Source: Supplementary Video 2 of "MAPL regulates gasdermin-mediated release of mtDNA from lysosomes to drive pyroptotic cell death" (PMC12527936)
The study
The authors use adenovirus to make cultured human cells overexpress MAPL, a SUMO E3 ligase of the mitochondrial outer membrane, and study how this affects mitochondria, lysosomes, mitochondrial DNA and cell survival.

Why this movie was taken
It is part of the live imaging of DNA and organelles in MAPL-expressing cells. It shows a small cropped region of a living U2OS neo cell (human osteosarcoma line carrying an empty vector) after 24 h of MAPL expression, imaged by spinning-disk confocal microscopy at 37 °C. Green is PicoGreen, a dye for DNA. Magenta is fluorescent dextran, fed to the cells for 6 h and chased for 18 h to label lysosomes. Blue is MitoTracker, labelling mitochondria. Overlapping colours look white or mixed. Single panel, 26 frames, typically one per 1.5 s; the printed clock runs from 00:00 to 00:37 (read as min:s). No scale bar is seen in the supplied frames.

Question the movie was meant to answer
How do the DNA, lysosome and mitochondria signals move and change relative to one another over this period?

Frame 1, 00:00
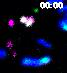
This cell's mitochondria keep their genome inside the matrix, packed with TFAM into nucleoids, while its lysosomes are acidic, nuclease-rich compartments that degrade delivered material, including DNA. MAPL attaches SUMO to proteins from the outer mitochondrial membrane. After 24 h of its overexpression, the movie asks whether DNA stays in mitochondria or turns up elsewhere, and how lysosomes relate to it.

At the start, DNA already sits in more than one compartment. An elongated mitochondrion carries a concentrated PicoGreen focus near one end, probably one nucleoid or a cluster, with weaker signal toward the other; a mitochondrion at the edge of the field also holds a focus. The short mitochondrion between them has no obvious DNA, as could follow from fission, DNA loss or a nucleoid out of focus. A group of two or three touching dextran-loaded lysosomes is strongly PicoGreen-positive, whereas a nearby lysosome, and two smaller, dimmer ones beside a rounder mitochondrion, carry dextran with little DNA, so loading differs between lysosomes. Dextran plus PicoGreen alone would give this overlap, so it does not show mitochondrial membrane inside. A faint DNA spot beside the group lies outside both labelled organelles; it could be released DNA or DNA in an unlabelled vesicle. PicoGreen cannot identify the DNA's origin, and one frame cannot show how it reached the lysosomes.

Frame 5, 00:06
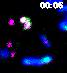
The free DNA spot appears to meet the lysosome group: it closes in within about 3 s, and from 00:03 to 00:06 PicoGreen signal with little dextran borders the two lysosomes on the side it came from. This looks like docking rather than completed fusion, which should let dextran mix into it, although the last step of the approach falls between two frames. The lysosomes shift as it arrives, their dextran-rich member swinging round so the group becomes more compact. The short approach and lasting contact would suit a DNA-carrying vesicle, perhaps motor-driven and then tethered, but diffusion or overlap in depth remains possible. A second small DNA spot shows on the group's opposite side at 00:03, barely visible 1.5 s before and after, so more than one DNA body outside mitochondria is present; probably it passed briefly through focus. Neither spot was seen leaving a mitochondrion, so their origin is open.

The short mitochondrion pivots, and a weak dextran signal appears over part of it by 00:06, perhaps a lysosome touching it or passing above or below. The elongated mitochondrion keeps its bright nucleoid focus near one end, with no visible loss of DNA.

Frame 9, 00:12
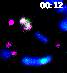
The docked DNA stays with the lysosome group without clearly merging into it. A PicoGreen-rich, dextran-poor patch still sits between the two lysosomes at 00:12. It is dimmer than at 00:06, which could mean content mixing, DNA digestion or a shift in depth. PicoGreen and dextran also rearrange at the far end of the group: DNA signal dominates there around 00:09 to 00:10, then dextran by 00:12. Tethered lysosomes rolling around one another would explain this more simply than DNA transfer.

The short mitochondrion hops toward this group between 00:07 and 00:09, swinging back toward its starting orientation and halving the gap, then holds its distance; a single quick step suits a motor or a tug better than slow drift. It leaves behind the dextran signal that overlapped it: dextran lies beside it at 00:07 and a faint spot is farther away by 00:10, so if this is one lysosome, the encounter was brief, with no visible engulfment.

In the elongated mitochondrion, the nucleoid focus shifts inward between 00:07 and 00:10 while both ends of the mitochondrion stay almost in place, leaving more matrix beyond it. The nucleoid therefore slid within the matrix rather than the tip growing out, and its DNA stays inside.

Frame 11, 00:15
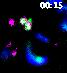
The elongated mitochondrion bends sharply: still nearly straight at 00:13, by 00:15 it is curved, with its DNA-poorer end swung toward the lysosome group. A change within about 1.5 s suggests active pulling, perhaps by a motor on a microtubule or through a tethered neighbour, although recoil from released tension could also do it. Its bright nucleoid stays in the body near the opposite end. Faint PicoGreen signal extends past the MitoTracker at the moving end and also fringes the inner curve. This could be a thin, DNA-containing protrusion or escaping DNA, but if the channels were taken one after another, such fast motion alone could separate them, so release is not shown.

The docked DNA reappears as a distinct, dextran-poor spot at the edge of the lysosome group. This weakens digestion or content mixing as the reason for its earlier dimming, and favours rotation or a depth change while it stayed attached. The short mitochondrion has stopped approaching.

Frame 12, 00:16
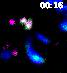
The elongated mitochondrion partly straightens and stretches toward the lysosome group. Its upturned nucleoid-bearing end swings into line with the body, and MitoTracker now tapers into the space where only faint PicoGreen lay at 00:15. That argues against DNA escaping there; a moving, matrix-filled tip recorded at slightly different times in each channel is more likely. The PicoGreen fringe has also switched from the inner to the outer side of the bend, as such a lag would allow. A motor or tether pulling the thin end could extend the tip and draw out the bend, but elastic recoil may contribute. The nucleoid is carried along inside the matrix, and a gap from the lysosomes remains.

In the lysosome group, dextran now overlaps much of the docked DNA's position, leaving a weak PicoGreen rim. Mixing after fusion is possible, but this spot has faded and reappeared before, so rolling or overlap in depth remains just as plausible.

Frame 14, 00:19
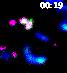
The elongated mitochondrion gives up its reach toward the lysosome group: by 00:18 its thin tip has drawn back and its body has folded into an L, a shape it keeps at 00:19. A motor or tether letting go, followed by elastic recoil, would fit this quick reversal, but a pull on the other end or a tip leaving focus is also possible. PicoGreen now lies within MitoTracker along the whole body and the fringe has largely gone once motion slows. This strengthens channel lag as its cause and weakens DNA escape. The nucleoid travels with the swinging end and stays concentrated in the matrix.

In the lysosome group, a compact PicoGreen-rich, dextran-poor spot stands out again at the outer edge by 00:19, after only a weak rim at 00:18. If it is the docked DNA, it has still not mixed fully with lysosomal content. Dextran emerges on the opposite flank, consistent with the group rolling.

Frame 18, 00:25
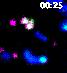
The short mitochondrion resumes its approach to the lysosome group in one quick step: at 00:21 its leading end nearly touches the lysosomes, then it falls back slightly, and from 00:22 to 00:25 a narrow gap about twice as wide remains. This could be motor transport or a brief contact that did not hold. The mitochondrion keeps its length and no part of it is seen entering a lysosome, so there is no sign of engulfment, although bright dextran would mask a little MitoTracker there. Faint PicoGreen reaches past its trailing end at 00:21 to 00:22 but lies within MitoTracker again by 00:24, so it is better explained by motion between channels than by DNA release.

The docked DNA fades into the group at 00:22, returns weakly at 00:24, and at 00:25 is a pale, ring-like body that seems to carry some dextran as well as PicoGreen. Partial fusion could cause that, but so could a lysosome rolling behind it.

The elongated mitochondrion keeps its bend while its raised arm shortens and thickens, consistent with relaxation after the earlier pull. Its nucleoid stays compact, now nearer the tip and still within the matrix.

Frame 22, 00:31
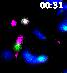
One lysosome breaks away from the group and runs toward the gap between the elongated mitochondrion and its rounder neighbour. The pair is still joined at 00:27, stretches by 00:28 and has nearly parted at 00:30. By 00:31 the departing lysosome has moved about 1.4 of its own diameters in one frame, while its partner stays behind, loaded with both dextran and PicoGreen. Slow stretching and then sudden release suggest a motor on a microtubule overcoming a tether.

The runner carried mixed dextran and PicoGreen at 00:30, but at 00:31 PicoGreen lies ahead of dextran along its path. Sequential imaging of one fast lysosome explains this better than DNA expulsion, though a separate DNA vesicle towed along is possible.

Faint PicoGreen links the separating lysosomes at 00:30. It could be the docked DNA, which is no longer distinct from 00:27, or lysosomal content drawn out between them, so fusion of the docked DNA remains unproven. The short mitochondrion's approach ends without visible capture, and the elongated mitochondrion keeps its compact nucleoid.

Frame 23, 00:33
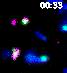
The breakaway lysosome completes its run and brakes between the rounder mitochondrion and the elongated one: its dextran has moved nearly two more lysosome diameters since 00:31, farther than in the step before, yet its contents line up again. At 00:33 PicoGreen and dextran overlap through most of its body, whereas at 00:31 PicoGreen lay ahead. This strengthens channel lag during fast transport as the cause of that separation and weakens DNA expulsion. A PicoGreen-rich patch on its trailing shoulder could still be uneven content or an attached DNA vesicle. The lysosome now covers the place where a small, DNA-poor lysosome had stayed since 00:00, and that one is no longer separate, so the two have probably met; the drawn-out shape would suit two touching bodies, or one still slowing. The newcomer sits beside the rounder mitochondrion, probably because its motor paused or it was tethered, but one frame shows proximity, not a stable contact.

The lysosome left behind keeps both dextran and PicoGreen. The elongated mitochondrion's raised arm lowers or leaves focus, while its nucleoid stays compact near the other tip.

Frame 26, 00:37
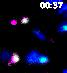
The breakaway lysosome has settled between the two mitochondria and rounded up by 00:34, as expected once a motor stops stretching it. Its contents remain uneven: PicoGreen and dextran overlap on the side facing the elongated mitochondrion, while a dextran-rich, DNA-poor part lies opposite and extends into a small tail that shows only weak PicoGreen. Because this asymmetry lasts after fast travel ends, channel lag no longer explains it well. Two touching lysosomes with different loads, not fully mixed, would fit, perhaps including the small DNA-poor one it ran into; a tubule is also possible.

The lysosome left behind loses its PicoGreen fringe, and its two signals coincide from 00:34 to 00:37. Its dextran-only neighbour gains no evident DNA. A faint dextran-positive vesicle that has lingered near the short mitochondrion comes closer by 00:36, without visible capture.

The elongated mitochondrion humps up again, but its nucleoid stays compact in the matrix. Over these 37 s, DNA-loaded lysosomes move and rearrange, yet no mitochondrion visibly hands DNA to one; their loading probably came earlier.

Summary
Mitochondria keep their genome in matrix nucleoids, while lysosomes receive and degrade material, including DNA. In this MAPL-expressing cell, PicoGreen already marks mitochondria, a lysosome group and one spot outside both at 00:00. That spot appears to reach the group within about 3 s and stay attached, and a second free spot shows briefly at 00:03. The docked patch fades and reappears at the group's edge (00:12, 00:19), so docking is better supported than complete fusion. From 00:13 to 00:19 the elongated mitochondrion bends, reaches toward the lysosomes and retracts, probably through pulling and recoil, while its nucleoid stays compact inside. The short mitochondrion, without obvious DNA, approaches in quick steps (00:09, 00:21), nearly touches the group at 00:21, then falls back uncaptured. Between 00:27 and 00:31 one DNA-loaded lysosome stretches away from its partner and runs off, probably motor-driven. It stops between two mitochondria by 00:34, having probably met a small DNA-poor lysosome that had stayed there since the start. At 00:37 its contents remain uneven, and its former partner still holds DNA and dextran.

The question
The movie answers this partly. It clearly shows DNA signal in both mitochondria and dextran-loaded lysosomes (00:00 to 00:37), and DNA and dextran travelling together when a lysosome leaves its group. They separate along its path at 00:31 but largely overlap again by 00:33, which fits lag between channels better than DNA expulsion. The mitochondria move and bend, yet the elongated one keeps its nucleoid (00:00, 00:19, 00:37), and no mitochondrion is seen entering a lysosome; faint MitoTracker inside one would be hidden by bright dextran. An extramitochondrial DNA spot appears to meet lysosomes (00:00 to 00:06), but its origin and fusion are unresolved. How DNA reached the lysosomes is therefore not shown. One cropped plane without a control cannot attribute any of this to MAPL.

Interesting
First, a dextran-rich lysosome close to the DNA-loaded group stays nearly PicoGreen-free throughout. Lysosomes may differ in DNA delivery or digestion, or acidity may alter the dye signal. The difference is clear; its cause is uncertain. Imaging a pH sensor, depleting DNase II and detecting mtDNA by FISH in fixed cells would separate these.

Second, the DNA spot seems to remain dextran-poor beside lysosomes for about 20 s. It could be a DNA-carrying vesicle tethered before fusion. Confidence is low to moderate, because the spot's identity is sometimes lost. Fast volumetric imaging with simultaneous channels, TFAM and outer-membrane labels, and correlative electron microscopy would test this.

Third, the travelling lysosome keeps a DNA-poor, dextran-rich side after it stops (00:37), perhaps two lysosomes touching, incomplete mixing or a forming tubule. The DNA-poor lysosome in its path makes the first plausible, but confidence is low for any one of these. A lysosomal membrane marker such as LAMP1, plus dextran photobleaching to test content exchange, would distinguish them.

